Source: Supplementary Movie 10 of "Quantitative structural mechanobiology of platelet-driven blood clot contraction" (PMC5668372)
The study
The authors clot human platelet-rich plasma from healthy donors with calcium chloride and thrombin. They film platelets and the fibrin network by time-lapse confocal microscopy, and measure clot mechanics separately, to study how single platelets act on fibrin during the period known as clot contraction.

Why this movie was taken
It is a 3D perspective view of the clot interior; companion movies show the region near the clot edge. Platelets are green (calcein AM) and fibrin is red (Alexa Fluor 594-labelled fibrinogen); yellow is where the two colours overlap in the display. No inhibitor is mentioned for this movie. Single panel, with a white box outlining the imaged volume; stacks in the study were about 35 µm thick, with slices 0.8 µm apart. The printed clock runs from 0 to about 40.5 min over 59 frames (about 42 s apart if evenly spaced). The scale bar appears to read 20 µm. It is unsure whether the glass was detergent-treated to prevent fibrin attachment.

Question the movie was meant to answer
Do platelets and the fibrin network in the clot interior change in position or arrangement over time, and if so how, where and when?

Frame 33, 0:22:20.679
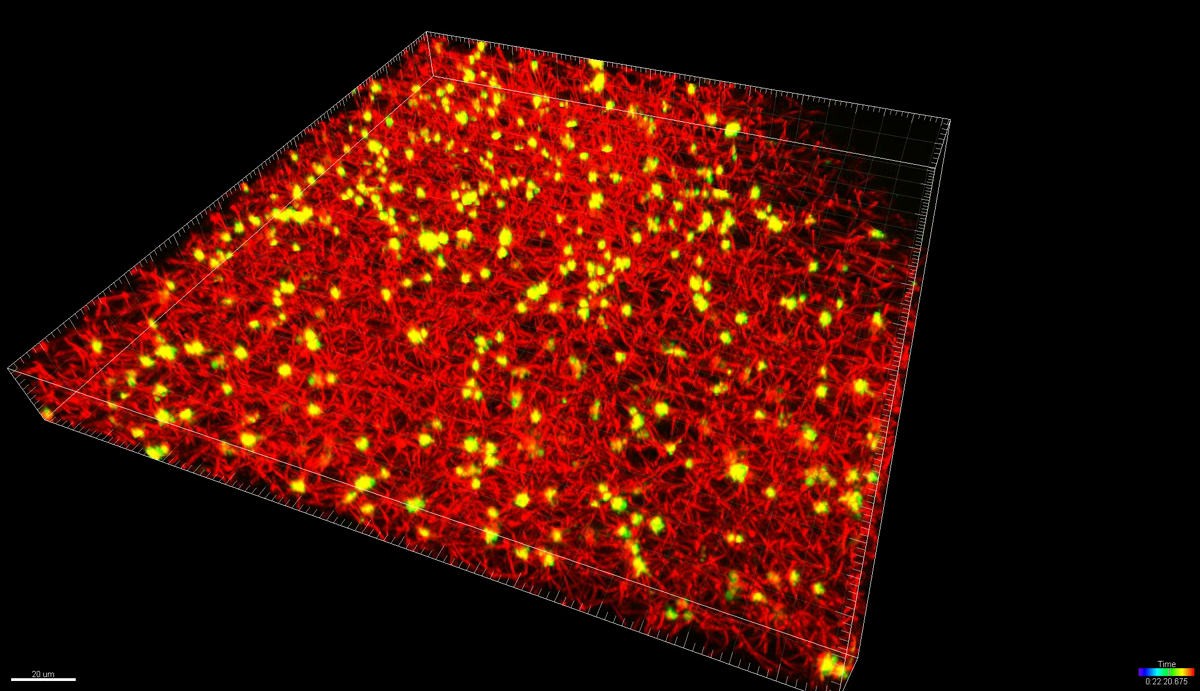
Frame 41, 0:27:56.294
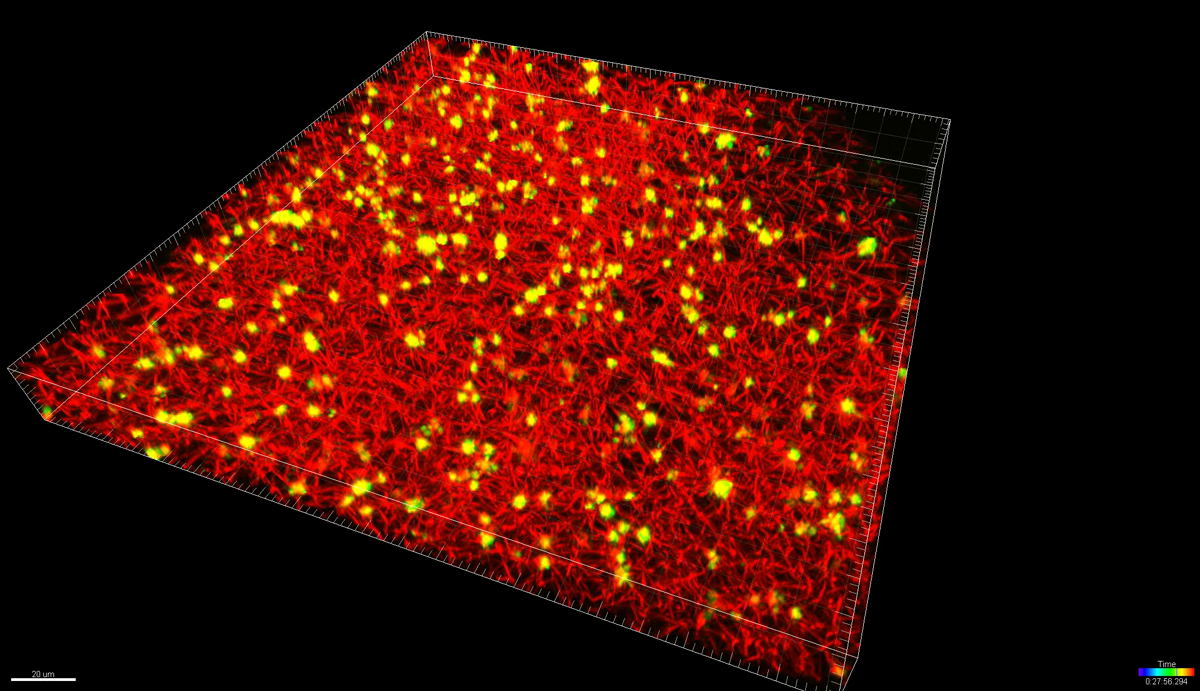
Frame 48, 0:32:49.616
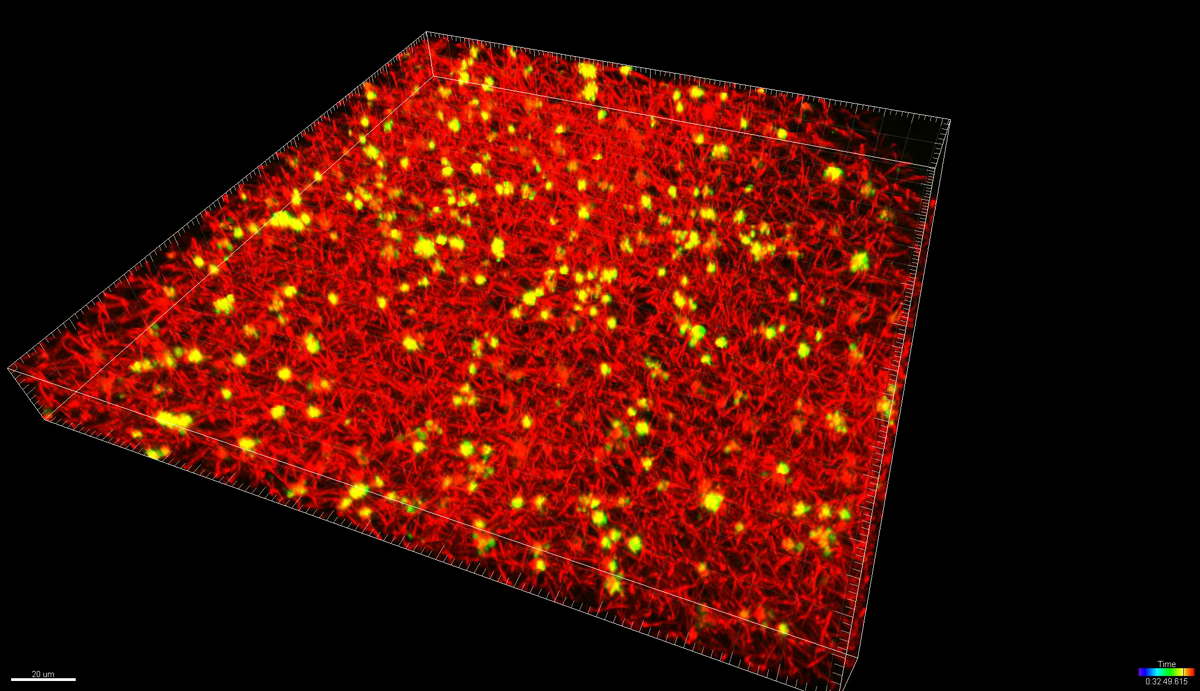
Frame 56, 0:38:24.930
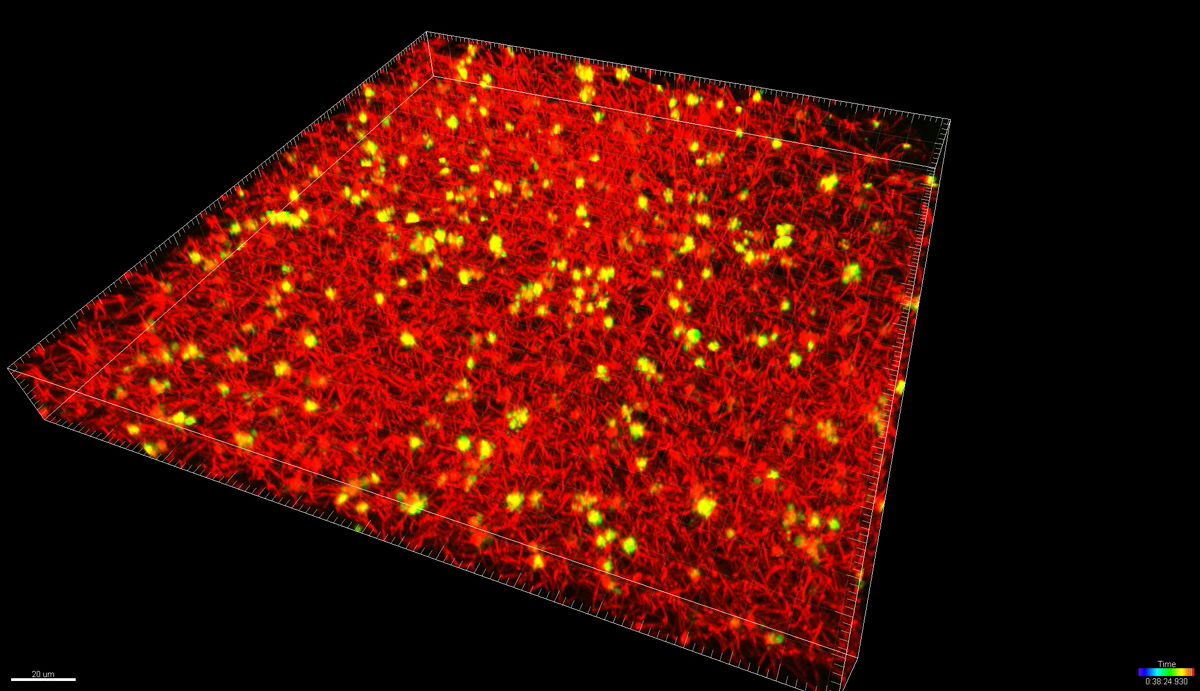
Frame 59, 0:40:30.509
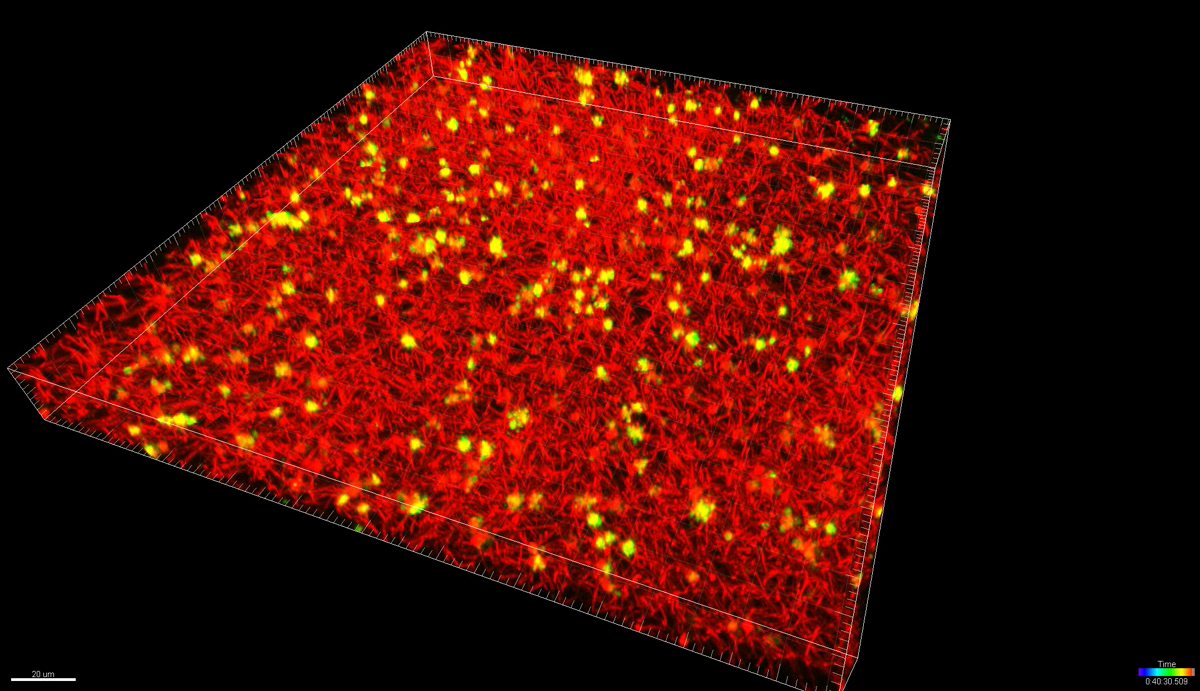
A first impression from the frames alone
Platelets convert one by one from compact, calcein-bright cells to lobed, dim, fibrin-positive remnants. Seen: compact bright bodies become broad or patchy within a few frames and then dim, leaving fibrin signal in place, while close neighbours stay compact. The change also happens where the clot is nearly still. Known: procoagulant platelets balloon and can lose membrane integrity, and calcein leaves leaky cells. Inference: a subpopulation may be switching state stochastically and so dropping out of the pulling population, which could contribute to the slowing late in the movie. Spreading, fragmentation and light damage remain possible.

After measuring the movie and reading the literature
Clot platelets turn lobed and fade individually
In one clot filmed for 40 minutes, about a third of the platelets followed (32 of 101) lost their compact glowing shape, usually through a patchy or lobed stage, and faded, each at its own time and most leaving fibrin behind; why they do so was not tested.

What cannot be decided comes first. The movie has one cell dye, calcein, and no marker of membrane failure, calcium or phosphatidylserine and no change of light dose, so the cause is untested. The first reader's idea that these cells stop pulling and slow the clot came out negative: around 27 conversions the fibrin changes speed exactly as it does elsewhere (-0.334 vs -0.328 px/frame, p=0.70), though the measure is coarse and lacks a positive control. The clot had already slowed by frame 38, and the paper's own speed curve falls from time zero.

The event itself is real. Compact green platelets become patchy or split into small lobes and then fade while neighbours stay compact. I followed 101 cells. Fifty-one tracks fell below half of their green; viewing each one leaves 32 conversions, 10 ambiguous and 9 lost or departed. Of 32 tracks that stayed bright, about 17 are clean compact cells, 3 begin to break up at the end and 12 are unreliable. The 32 conversions occur at frames 24-54, earlier than the stated frame 33, and take about 6 min. Green maxima per cell rise from 1.35 to 1.86, unlike in bright tracks (p=0.0004), but clearly in only 19 of 29. Excess red remains right after in 27 of 32 and at the end in 24, weaker than before. Neighbours do not convert together (p=0.64). The counting was unblinded and on one clot.

My best guess, about 50%, is late break-up with dye loss of thrombin-activated platelets, a kind of process described for activated platelets in PMC6591288, which likens it to thrombin-stimulated platelets; the thrombin paper itself could not be opened. The strongest rival, about 25%, is ordinary contraction: Fig. 1e of the source shows a single platelet turning patchy and dimmer as it packs fibrin, as does Movie 3. It does not readily explain cells that lose almost all green. Light damage, about 15%, stays open. Uniform bleaching alone does not fit staggered fading, but may add, and display saturation sharpens it.

Of three independent recordings, only Movie 3 shows something related; Movie 5 does not, and Movies 7/9 last only about 20 min. Movie 11 is the same clot and agrees.

The source pictures the change once (Fig. 1e) without comment; I found no text on it in the parts read or searched, and Figs 1-6 do not plot it. What may be new is small: the individual timing inside one contracting clot.

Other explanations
(1) Normal contraction: fibrin packs into the cell and calcein is squeezed into a patchy rim, with no damage: about 25%. For: Fig. 1e, platelet-only row, compact to broad, patchy and dimmer in 767 s with a growing fibrin core; Movie 3; platelet-bound fibrin grows in Fig. 2. Against: many cells go on to lose nearly all green, and fibrin excess does not rise at the fall but declines (80 to 60). (2) Light damage cell by cell: about 15%. For: 59 repeated stacks, losses larger than in the 23-stack Movies 7/9. Against: neighbours under the same dose remain compact; not decisive. (3) Uniform bleaching or dye leak: under 5% as sole cause, because of the staggered times; it probably adds (saturated fraction 0.34 to 0.16). Saturation can make slow loss look sudden. (4) Cells leaving the volume or tracker loss: true for 9 of 51 and possible for 10 more; about 5% for the rest. (5) Shading by denser fibrin: unlikely for the same reason as (3).

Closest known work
Nearest opened: PMC6591288 (passages): activated human platelets fragment and lose energy, 'similar to the fatal dysfunction and fragmentation of platelets stimulated by thrombin'; same process, but isolated platelets and immune complexes, no clot. PMC7062866 (passages): review, subpopulation of PS-exposing platelets with blebbing/ballooning, permeability to small molecules, coats including fibrin; mostly collagen plus thrombin. Not opened: Kim et al. 2019 Haematologica, PMC6717590, cited in PMC6591288 (not in the open collection; same first author surname as source, content beyond title only from memory), which may contain the same process directly. PMC8910683, PMC12293194: search hits only. What is left as new: only the per-cell timing inside a contracting clot (32 of 101, unrelated between neighbours).

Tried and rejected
First tracker lost dimmed cells and overstated dimming; replaced. Earlier figures of 50% dimmed and 32% persistent are raw track counts, corrected by viewing every track. Uniform bleaching, exit at the front face as the whole cause, neighbour-to-neighbour spread and dependence on starting brightness (rho 0.09) not supported. Local motion change at conversion: none found. Two ids tried for Kim 2019 could not be opened.

